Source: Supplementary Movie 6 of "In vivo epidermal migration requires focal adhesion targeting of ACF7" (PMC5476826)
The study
The authors ask how ACF7, a large protein that can link microtubules and actin filaments, is controlled in skin epidermal cells, and whether this matters for cell movement. Cultured mouse keratinocytes are grown into skin-like tissue on dermis, grafted onto nude mice, wounded, and imaged in the living animal by multiphoton microscopy.

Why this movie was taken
It is one of a set comparing grafts of different genotypes. Here the grafted cells lack their own ACF7 (knockout, KO) and re-express ACF7 with tyrosine 259 changed to phenylalanine (Y259F; label 'KO + ACF7 YF'), which cannot be phosphorylated at that site. The companion movie shows KO cells given normal ACF7. Cells carry the histone marker H2B-RFP, so bright spots are nuclei of grafted cells, shown in greyscale. Single panel; one frame per minute for 30 minutes, clock at top left. No scale bar; the wound edge and wound centre are not marked.

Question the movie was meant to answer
How do grafted epidermal cells carrying only Y259F ACF7 behave after wounding: do their nuclei move, how fast, and in what directions?

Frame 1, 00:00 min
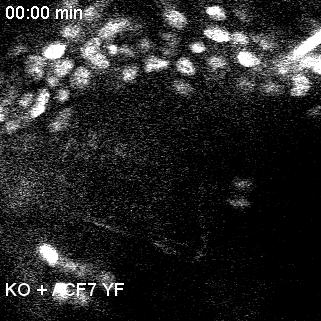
Grafted epidermal keratinocytes are repairing a wound in living skin, a job that normally requires cells at the margin to spread and crawl into the gap while staying attached to their neighbours. To advance, each cell builds actin-rich protrusions and integrin adhesions at its front and releases older adhesions. From other work, ACF7 guides microtubules along actin toward those adhesions and promotes their turnover, and keratinocytes without it migrate poorly. Tyrosine 259 lies in ACF7's actin-binding region, so its phosphorylation could tune the grip on actin. Here the only ACF7 cannot be phosphorylated there, which tests whether cells need that switch to move.

At the start, H2B-RFP shows grafted cells gathered in a loose, curved band, bordering a region with few labelled nuclei. That region is probably the wound bed, though unlabelled tissue or cells outside the focal plane could look the same. A small group and a faint pair of nuclei lie apart from the band. Nuclei range from round to elongated, some lying along the border and others oblique to it, so the cells share no obvious orientation. Differences in brightness probably reflect depth and reporter level. H2B marks neither protrusions nor adhesions, and one frame cannot show motion, so nuclear displacement will be the readout.

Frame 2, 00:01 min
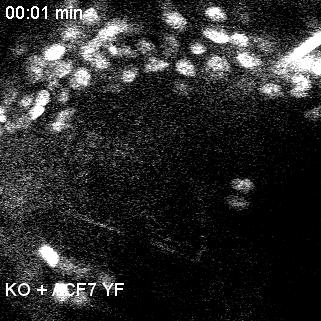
The grafted keratinocytes keep the same neighbours over this minute, and none has clearly advanced on its own into the sparsely labelled region. The band as a whole does shift toward that region, by about a twentieth of a nuclear length, and the small group beyond the sparse region shifts the same way, away from the band. Wound edges closing on each other would converge, so the skin is more likely being carried as one piece. This is no evidence yet of a migration defect. Basal keratinocytes near scratch wounds in mouse skin moved at a median of about 0.05 µm per minute (PMC7723264), so even a well-migrating cell could look still here.

What changes most is how strongly individual nuclei show. One at the border and the isolated pair become clearer, while other border nuclei fade; more nuclei gain signal than lose it. H2B-RFP is stably bound in chromatin, and its expression cannot change this much in a minute, so the tissue has most likely shifted in depth, bringing more of this cell layer into focus. Appearing or fading therefore should not be counted as migration.

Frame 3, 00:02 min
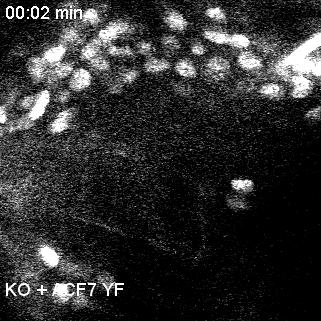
The grafted keratinocytes still show no advance of their own: the band keeps its neighbour order, and no border cell moves ahead of the others. The band as a whole keeps shifting toward the sparse region, by nearly a tenth of a nuclear length since the start, and the small group on the far side goes the same way. The isolated pair hardly moves, but it is also coming into focus, so its position is less certain. Sideways tissue drift can therefore already mimic wound-directed crawling. Two minutes remains too short to judge migration with Y259F ACF7 as the cells' only ACF7.

The most striking change is in the band, where two touching nuclear profiles now read as one long, bright profile. Its ends have barely moved relative to neighbouring nuclei, so this is not a nucleus stretching forward, and nuclear fusion would be implausible here. More likely, a small depth shift sections two overlapping nuclei, or a single bent or indented one, through a different level. Another pair in the band also appears joined, while a border nucleus nearby dims. In the isolated pair, one nucleus brightens strongly while its partner hardly changes, which suits neighbours at different depths. Nuclear shape over a single minute is therefore a poor guide to cell polarity in this tissue.

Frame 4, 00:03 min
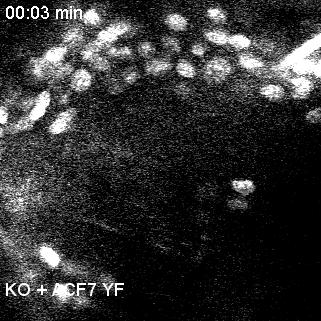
The grafted keratinocytes still make no advance of their own. Nuclei in the band and the isolated pair beyond it are displaced slightly the same way, by about a twentieth of a nuclear length, with neighbour order and spacing kept. Crawling cells would move relative to one another, so this is most likely the living skin continuing to shift as a whole. Because part of that shift points into the sparse region, displacements need to be judged against neighbours.

Several nuclei now show dimmer patches inside a brighter chromatin outline, probably nucleoli and other regions poor in H2B, as the optical section passes through them at a better level. A border nucleus that looks longer probably reflects the same depth change rather than stretching toward the gap. Diffuse signal strengthens within the sparse region, but without a nuclear outline; it could be deeper cells or tissue autofluorescence, not arriving keratinocytes.

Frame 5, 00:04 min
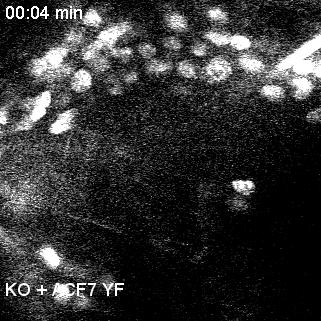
The grafted keratinocytes are still being carried rather than crawling. Border nuclei, the isolated pair and the small separate group again shift the same way, by only a few hundredths of a nuclear length, with neighbour order kept. Since the start the band has moved more than a tenth of a nuclear length toward the sparse region without spreading apart. No cell with Y259F ACF7 has visibly broken away into that region, but slow crawling would still be hard to detect.

The tissue keeps shifting in depth as well. A large round nucleus at the border shows its mottled chromatin more clearly while its immediate neighbour dims. One elongated border nucleus fills out with both ends nearly fixed, so it is not reaching forward. A faint, roughly nucleus-sized patch that has risen beside the isolated pair is now clear. It appeared in place without crossing from the band, so it is probably a deeper cell coming toward focus, not an arriving one.

A fine line in the sparse region is too thin for a nucleus. It has not shifted with the cells or changed with depth, so it is probably not a matrix fibre in their layer; it may be fixed relative to the microscope, and cannot be used to identify the wound bed.

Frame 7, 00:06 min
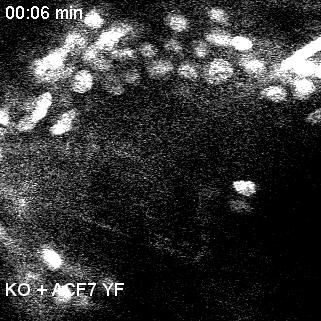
The grafted keratinocytes are being carried with the skin rather than crawling. Nuclei in the band, the isolated pair and the small separate group all shift by a similar small step in nearly the same direction, less than a tenth of a nuclear length over two minutes. The shared shift of the earlier minutes therefore continues. It runs partly from the band toward the sparse region, so it could be mistaken for wound-directed advance. The isolated pair moves about equally, though, and the small group on the far side moves away from the band, not toward it. Any independent movement by cells with only Y259F ACF7 remains below what can be resolved.

Depth changes continue: a cluster in the band fills in and a neighbouring nucleus brightens, while two faint border nuclei blur. The dimmer end of an elongated border profile strengthens without extending, perhaps a second, overlapping nucleus. The diffuse signal in the sparse region holds roughly steady and still lacks any nuclear outline, so it gives no sign of arriving cells.

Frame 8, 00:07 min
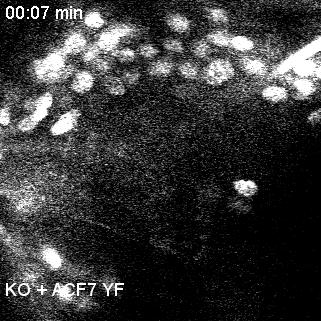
The grafted keratinocytes still show no crawling of their own. Nuclei in the band shift together by only about a fiftieth of a nuclear length, with neighbour order kept, and the isolated pair and small group move no further. This minute's shift runs mainly along the band rather than into the sparse region, as expected if the skin carries the cells passively, and it is smaller than before. Seven minutes without a resolved advance is compatible with impaired migration, but also with slow normal crawling.

Depth shifts explain the visible changes better. One elongated border nucleus brightens and widens while its end nearest the sparse region stays almost fixed, so it is not pushing forward. A faint border nucleus regains its mottled chromatin outline. Diffuse signal in the sparse region strengthens, still without a nuclear outline. It has risen overall since the start, together with many nuclei, which fits a gradual change of focal level better than cells arriving in the gap.

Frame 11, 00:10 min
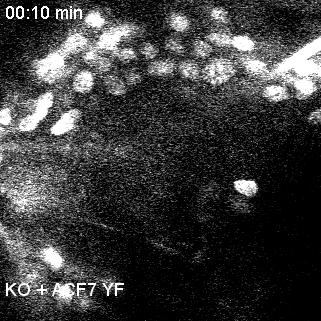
The keratinocytes carrying only Y259F ACF7 stay in place for another three minutes. Nuclei in the band shift together by about a thirtieth of a nuclear length, without changing neighbours, and the part of the earlier shared shift that ran toward the sparse region has stopped and begun to reverse. That reversal suits skin settling under the microscope better than migration. The gap to the isolated pair does not visibly close.

Ten minutes of stillness is still weak evidence for a defect. Basal keratinocytes near scratch wounds in mouse skin moved at a median of about 0.05 µm per minute (PMC7723264), which would amount to only about a twentieth of a nuclear length if nuclei are about 10 µm long; faster crawling, at a few tenths of a micrometre per minute, should have shown. The lack of movement fits poor adhesion turnover when ACF7 cannot be phosphorylated, but nuclei cannot show adhesions, and normal ACF7 is the needed comparison.

In the isolated pair, the brighter nucleus looks more angular and its H2B-poor patches are lost as its signal saturates, so this need not be a chromatin change.

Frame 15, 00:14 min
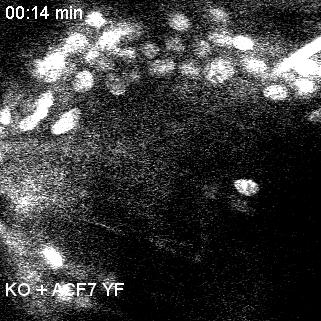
The keratinocytes with only Y259F ACF7 stay parked for another four minutes, and they do not wander either. A cell that had lost only its sense of direction should still displace relative to its neighbours, whereas these nuclei keep their spacing and shift together by only about a fiftieth of a nuclear length. So far the picture fits low motility better than brisk but misdirected crawling, though very slow wandering would be missed. The component of this shared shift across the border now points slightly away from the sparse region, so the band is giving back a little of its early displacement, probably as the skin relaxes.

The two elongated border nuclei keep their oblique long axes without sliding along them. Their shape therefore need not mean active migration; crowding or tension from cells held by stable adhesions could produce it, though H2B-RFP cannot show this.

H2B-poor patches show again in the brighter isolated nucleus as its saturation eases, which fits a small depth shift rather than chromatin remodelling. The faint patch beside the pair remains in place without sharpening into a clear nucleus.

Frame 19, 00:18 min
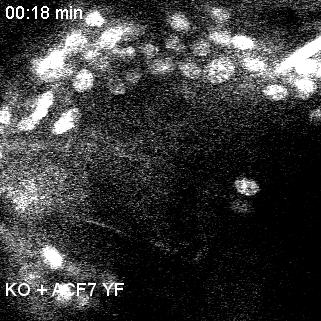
The keratinocytes carrying only Y259F ACF7 still show neither advance nor wandering. Nuclei along the band keep their neighbours and shift together by only about a fiftieth of a nuclear length, slightly away from the sparse region, and the isolated pair gains no ground. If nuclei are about 10 µm long, crawling at 0.3 µm per minute would have covered roughly half a nuclear length by 18 minutes, which should be visible. At the 0.05 µm per minute typical near scratch wounds in mouse skin (PMC7723264), it would be under a tenth, close to what can be resolved. Fast crawling is therefore excluded here, ordinary slow crawling only barely. Stable, slowly released adhesions would explain such stillness, but so could a quiescent part of the wound; only matched cells with normal ACF7 can separate these.

One elongated border profile now dims at one end while the other stays bright, supporting the earlier idea of two overlapping nuclei, or one tilted nucleus, rather than a cell stretching. Nearby, a faint profile resolves into two small, dim nuclei. The second was already faintly present and neither shows condensed chromatin, so a depth change is likelier than division. The faint patch beside the isolated pair fades where it lay, as expected for a cell leaving focus rather than migrating away.

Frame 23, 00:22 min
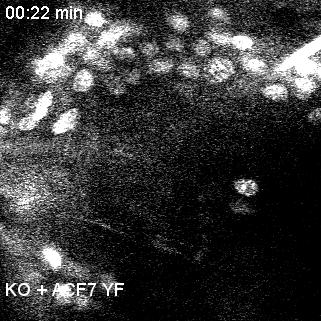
The keratinocytes with only Y259F ACF7 remain held in place through 22 minutes. Band nuclei keep their neighbours, the isolated pair gains no ground in either direction, and the bright nucleus in the small separate group stays where it was. Stationary nuclei do not mean inactive cells: each could still extend and retract protrusions, which H2B-RFP cannot show, without its body following. Keratinocytes lacking ACF7 are known to release adhesions slowly, so failed translocation of this kind is plausible here, though tight cell-cell attachment could also hold them.

The two dim nuclei that resolved four minutes ago blur back together, which further weakens division as an explanation. The dimmer end of the elongated border profile now has a mottled outline of its own beside the brighter part, favouring two overlapping nuclei. The brighter isolated nucleus again shows distinct H2B-poor patches, consistent with continuing small depth shifts rather than chromatin change.

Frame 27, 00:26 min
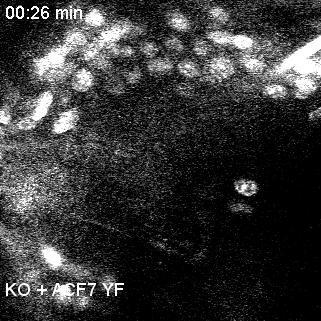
The keratinocytes with only Y259F ACF7 stay in place through 26 minutes, in the rows behind the border as well as at it. If followers were still crawling behind a stalled front, they should crowd toward it; instead, nuclear spacing within the band is kept, and no border cell breaks out as a leader. The low motility therefore seems shared across the visible sheet, as expected if every cell carries the same defect in adhesion release, although low migratory drive in this region would look the same. The isolated pair also keeps its distance from the border.

The remaining changes fit small depth shifts. The faint isolated nucleus sharpens as the large round border nucleus blurs, and one of the two dim nuclei reappears while its neighbour fades. The dim end of the elongated border profile weakens independently of its bright part, further supporting two overlapping nuclei rather than a cell retracting.

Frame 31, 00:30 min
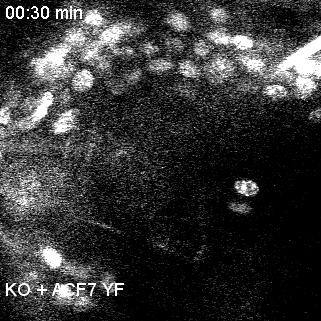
The keratinocytes with only Y259F ACF7 end the half hour close to where they were: band nuclei keep their neighbours, the isolated pair keeps its distance from the border, and displacements in these last four minutes are no larger than minute-to-minute jitter. Crawling at 0.3 µm per minute would by now have carried a cell about one nuclear length, if nuclei are about 10 µm long. At the median of 0.05 µm per minute reported near scratch wounds in mouse skin (PMC7723264), it would be about a seventh, more than these nuclei typically move relative to one another. With so little net movement, they have no meaningful preferred direction of their own.

Y259F should leave ACF7's microtubule-binding end intact, so having the protein may not be enough. Probably, without phosphorylation near its actin-binding site, ACF7 engages actin poorly, and microtubules are not guided well enough to adhesions to promote their release. This movie shows only the stillness; matched cells with normal ACF7 must show whether the mutation causes it.

The elongated border profile's dim end loses its outline while the bright part persists, consistent with a depth shift.

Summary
Keratinocytes close a wound by protruding at the front, gripping matrix through integrin adhesions and releasing older ones. From other work, ACF7 guides microtubules along actin to those adhesions and speeds their release (reviewed in PMC8012552). Here the cells' only ACF7 cannot be phosphorylated at Y259, in its actin-binding domain, so guidance to adhesions probably fails.

H2B-RFP shows grafted cells in a curved band beside a sparsely labelled region, probably the wound bed. From 0 to 7 min the band shifted as a unit by roughly a fifth of a nuclear length, partly toward the sparse region; the isolated pair and the small group went broadly the same way. The small group lies beyond the sparse region and moved away from the band, so the two sides did not converge. From 7 to 30 min the band slowly gave back about 40% of its displacement toward the sparse region. This shared motion and reversal are best explained by skin settling. Nuclei kept their neighbours, no border cell broke out as a leader, and the gap to the isolated pair narrowed slightly, then reopened. The field brightened until about 12 min, then dimmed partly, and nuclei changed outline throughout, mostly from depth shifts. I saw no convincing division or death.

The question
Cells carrying only Y259F ACF7 barely move. Discounting shared motion, nuclei change position relative to each other over 28 min by typically a twentieth, and at most about a seventh, of a nuclear length. If nuclei are about 10 µm long, typical relative speed is below roughly 0.03 µm per minute, too little to assign direction; the published median near scratch wounds in mouse skin is about 0.05 (PMC7723264). In the companion movies, nuclei shift about one nuclear length in KO cells given normal ACF7, about 1.4 in wild type, and hardly at all in KO. Most of that displacement is also shared, so drift and collective advance are hard to tell apart in every movie. Relative movement is also larger with normal ACF7 than with Y259F, about an eighth of a nuclear length, though fewer nuclei could be matched there. The Y259F field thus resembles KO more than rescue, but with one field each. The wound edge is unmarked, protrusions and adhesions are invisible, and slow or vertical movement could be missed. Blaming the mutation needs replicate wounds and a fixed tissue landmark.

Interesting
One border nucleus, clear from about 3 min, looks larger and rounder than its neighbours. It could be polyploid, as some keratinocytes become, or simply flattened or overlapping another. Low confidence; z-stacks with DNA-content measurement would tell.

Elongated nuclei lie at one end of the border and keep their oblique axes from 3 to 30 min, while many nuclei elsewhere are rounder. Local tension or crowding could stretch cells that cannot release adhesions. The pattern is moderately certain, the cause is not; laser-cut recoil and vinculin staining, compared with normal-ACF7 grafts, would test it.

A fine line in the sparse region, easily taken for a matrix fibre, stays fixed in the field while the nuclei around it shift, and does not change as the focal level does. It is probably not in the cells' layer and may be on the coverslip or in the optics, so it is no landmark for migration. Moderate confidence; moving the stage or imaging collagen by second-harmonic signal would settle it.

A very bright, straight rod abuts the other end of the band throughout. It is too long for a nucleus and may be an autofluorescent hair shaft or cornified fold. If it is hair, nearby cells might be follicle-associated and behave differently from interfollicular cells. Low to moderate confidence; spectral imaging, an unlabelled graft and follicle-marker staining would check.

